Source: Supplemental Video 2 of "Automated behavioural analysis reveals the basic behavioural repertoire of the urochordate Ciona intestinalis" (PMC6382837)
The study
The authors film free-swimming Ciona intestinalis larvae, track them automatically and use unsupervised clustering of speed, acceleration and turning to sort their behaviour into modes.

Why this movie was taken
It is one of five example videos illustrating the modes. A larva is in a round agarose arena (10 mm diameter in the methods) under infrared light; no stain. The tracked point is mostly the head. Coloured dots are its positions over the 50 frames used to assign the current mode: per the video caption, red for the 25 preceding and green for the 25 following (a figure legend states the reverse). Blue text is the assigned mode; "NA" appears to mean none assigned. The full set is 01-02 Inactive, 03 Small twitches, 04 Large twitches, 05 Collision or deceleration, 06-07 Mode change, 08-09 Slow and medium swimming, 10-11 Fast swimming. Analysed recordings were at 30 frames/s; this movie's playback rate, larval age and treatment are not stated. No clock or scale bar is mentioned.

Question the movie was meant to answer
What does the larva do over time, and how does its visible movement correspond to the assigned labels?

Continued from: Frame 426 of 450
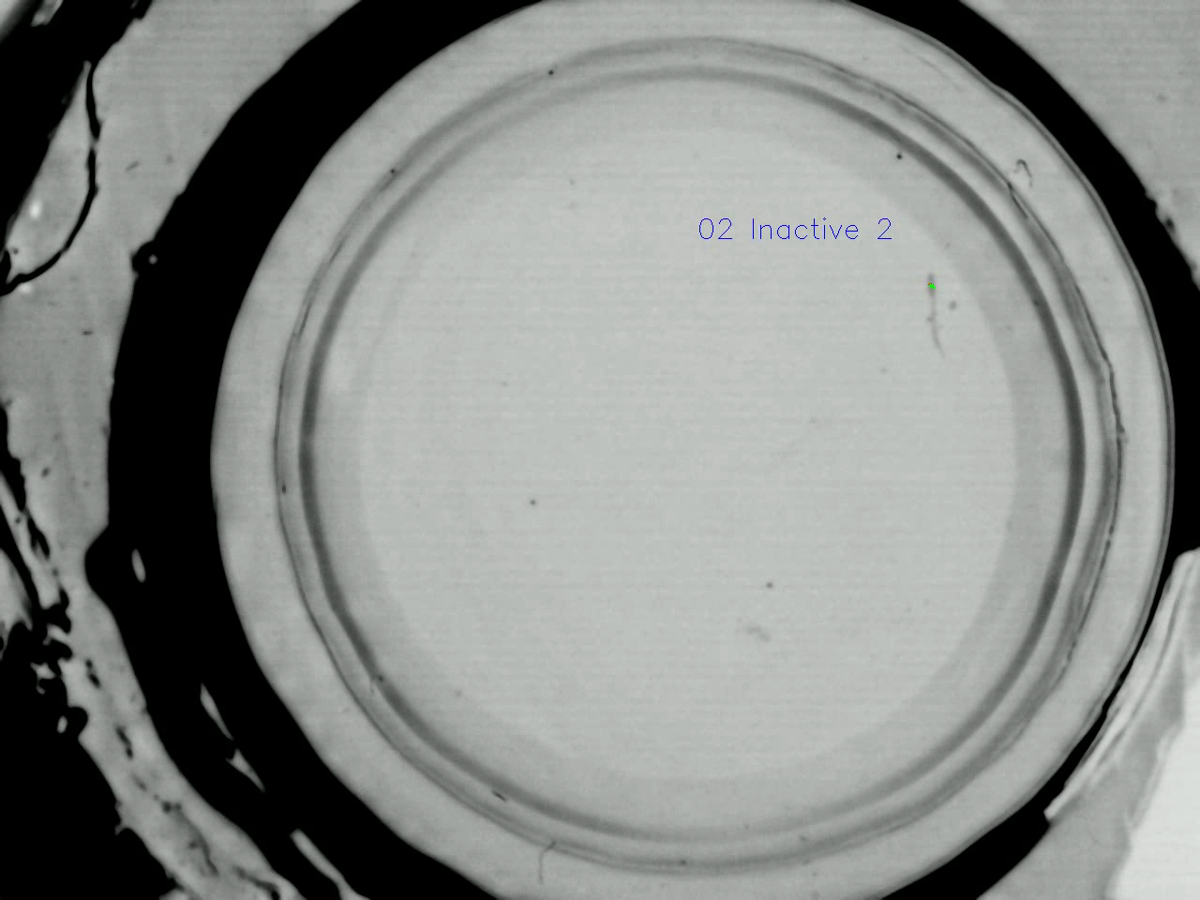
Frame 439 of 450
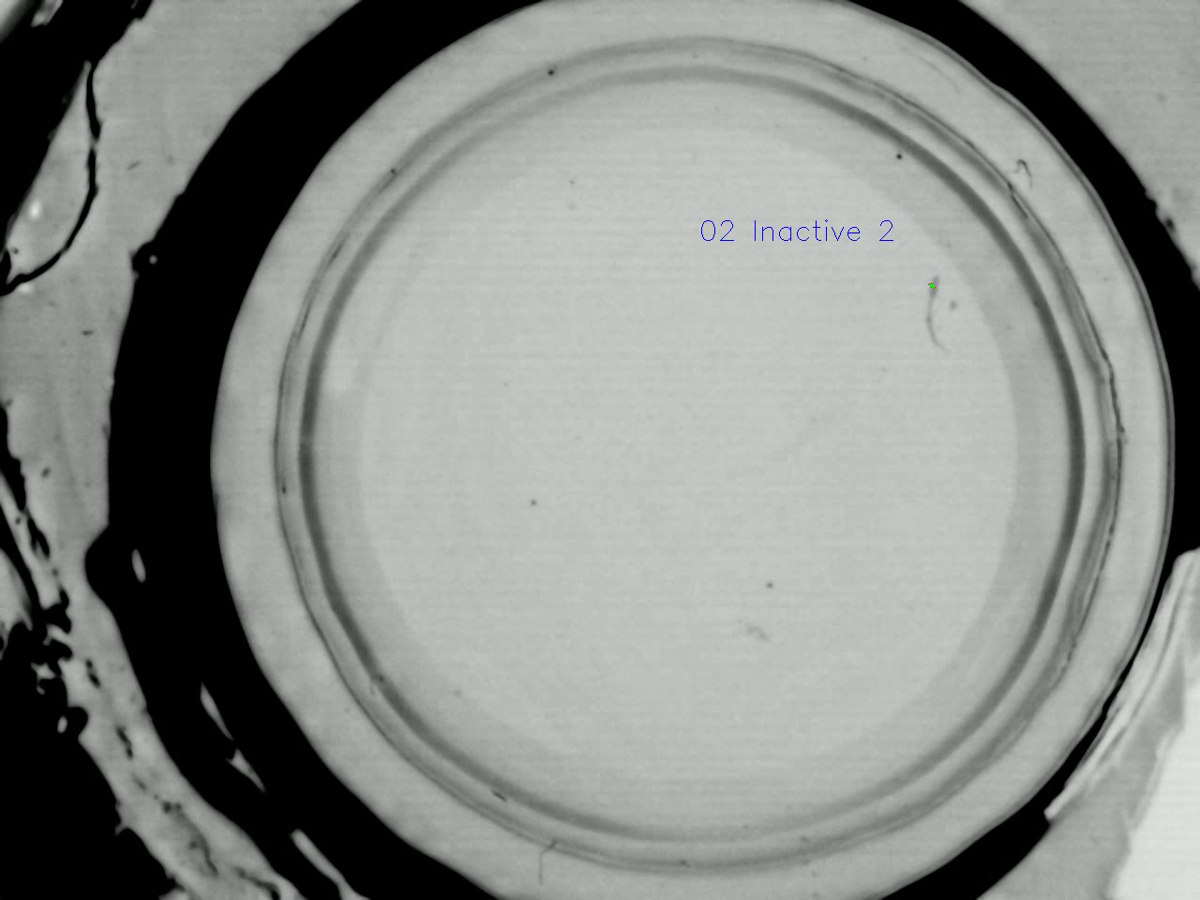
The larva breaks its rest with another one-sided tail bend, still without swimming. The tail is near its resting curve through frame 434, is bowed at 435 and strongly bowed at 436, then stays bent through 439 with the trunk tipped the same way. The bend thus builds within about 0.1 s at 30 frames/s and is held longer than most earlier twitches. Its concave side again faces the nearer wall, so probably a motor-ganglion discharge shortened the same muscle band. This repetition favours biased motor drive or a constraint from contact; no bend to the opposite side has appeared.

The label stays "02 Inactive 2" although the bend is among the strongest in the movie. The same happened at the bends near frames 30, 43, 91 and 305, so an isolated contraction is commonly scored as inactivity. The tracked region does tip toward the wall by a few hundredths of a millimetre, much as in bends labelled Small Twitches. The mismatch is therefore less a failure to detect recoil than a score in which one recoil counts for little.

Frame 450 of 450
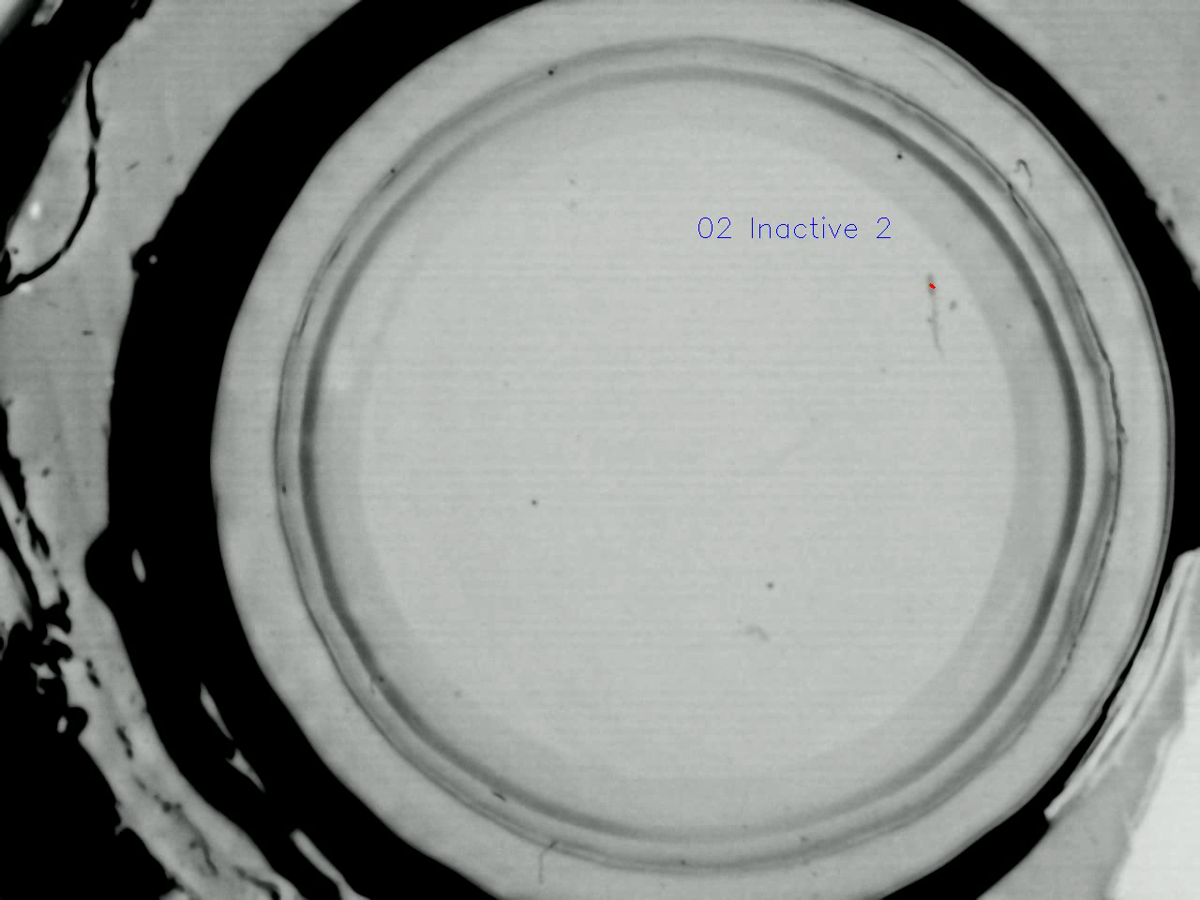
The larva relaxes its tail, makes one weaker bend to the same side, and ends the movie at rest; no swimming followed. The strong bend is still present at frame 440 and has opened by 441. A shallower curve builds again from 443 and peaks near 447, and the tail is near-straight at 449 to 450, with the trunk back near its earlier tilt. Probably a second, weaker motor-ganglion discharge followed the first by about 0.25 s at 30 frames/s, and the elastic notochord straightened the tail after each. No opposite bend appears, so alternating drive probably did not follow.

At frame 450 only red dots remain, as expected if red marks preceding positions and the track ends here, which favours the caption's colour order. If so, the windows near the end are incomplete and "02 Inactive 2" may be carried over. Complete windows at about 414 to 425 still included the bend at 439.

Overall, the larva alternates quiet with single or clustered one-sided twitches at one site. Its snout swings about 0.1 mm with each strong bend, so the snout is not a fixed anchor point, but friction or a flexible attachment and biased motor drive remain unresolved.

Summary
Ciona's motor ganglion drives a muscle band on each side of a tail stiffened by the notochord. From other work, alternating contraction produces swimming, and isolated contraction produces twitches. This larva stayed at one site and never visibly swam, but it twitched often. Followed frame by frame, its tail made about 17 clear bends, all concave toward the nearer wall. Scattered ones came early (near frames 31, 43, 91 and, during a brief lighting flicker, 110). A run followed at 142, 154, 169, 181, 197 and 209, about two per second if playback is 30 frames/s, with the deepest at 181. After one more at 243, it had about 2 s without a clear bend. A second run came at 305, 326, 345 and 360, then separate bends at 388 and 436–440, with a weaker one at 447. Most bends opened within 0.1 to 0.3 s. Probably brief motor-ganglion discharges shortened one muscle band, and the elastic notochord helped restore the tail. Trunk and tail swung in opposite directions, so the bends gave almost no travel: the snout advanced only about 0.06 mm over the movie.

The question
The larva alternates rest with one-sided tail twitches, and the labels follow twitch density better than single contractions. NA (frames 1–25) reflects a missing window. "03 Small Twitches" covers the two stretches where bends are frequent, 140–263 and 321–385, including straight-tailed frames, because each label summarises about 50 frames. It also appears briefly at 73–86, 110, 265 and 387–388, probably because the score sits near its boundary. "02 Inactive 2" fits the quiet around 45–72, 266–300 and 400–430. It also covers five clear bends (31, 43, 91, 305 and 439), so it does not mean an absence of muscle activity. Only these two modes appear, so swimming and the other modes are untested.

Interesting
1. All the clear bends were toward the same side. This could mean biased motor drive, or contact that limits bending to the other side. From other work, one MN2 motor neuron drives muscle only on its own side (PMC9880257), and larvae lacking a glycine receptor make series of unilateral flicks instead of alternating beats (PMC2822779), so a circuit can produce such output. The shared direction is sure, its cause is not. Filming from two angles, with calcium imaging of left and right muscle, would test it.

2. Isolated bends were labelled Inactive while clustered ones were labelled Small Twitches. The tracked region appears to recoil by a few hundredths of a millimetre in both cases, so the score, more than the tracking, may hide single twitches and underestimate motor-ganglion output. I am moderately sure, since tracking jitter is nearly as large. Scoring tail curvature by midline tracking across many recordings would test it.

3. The snout swung about 0.1 mm toward the wall in strong bends while the middle of the tail swung the other way. From other work, the adhesive papillae sit at the front of the trunk, so rigid papillar anchoring is unlikely; a flexible tether or friction on the agarose could still hold the site. Two distant specks drifted about 0.1 and 0.2 mm while one beside the larva barely moved, so local flow is uncertain. Gentle flow, side-view imaging, or larvae with disrupted papillae would distinguish these.

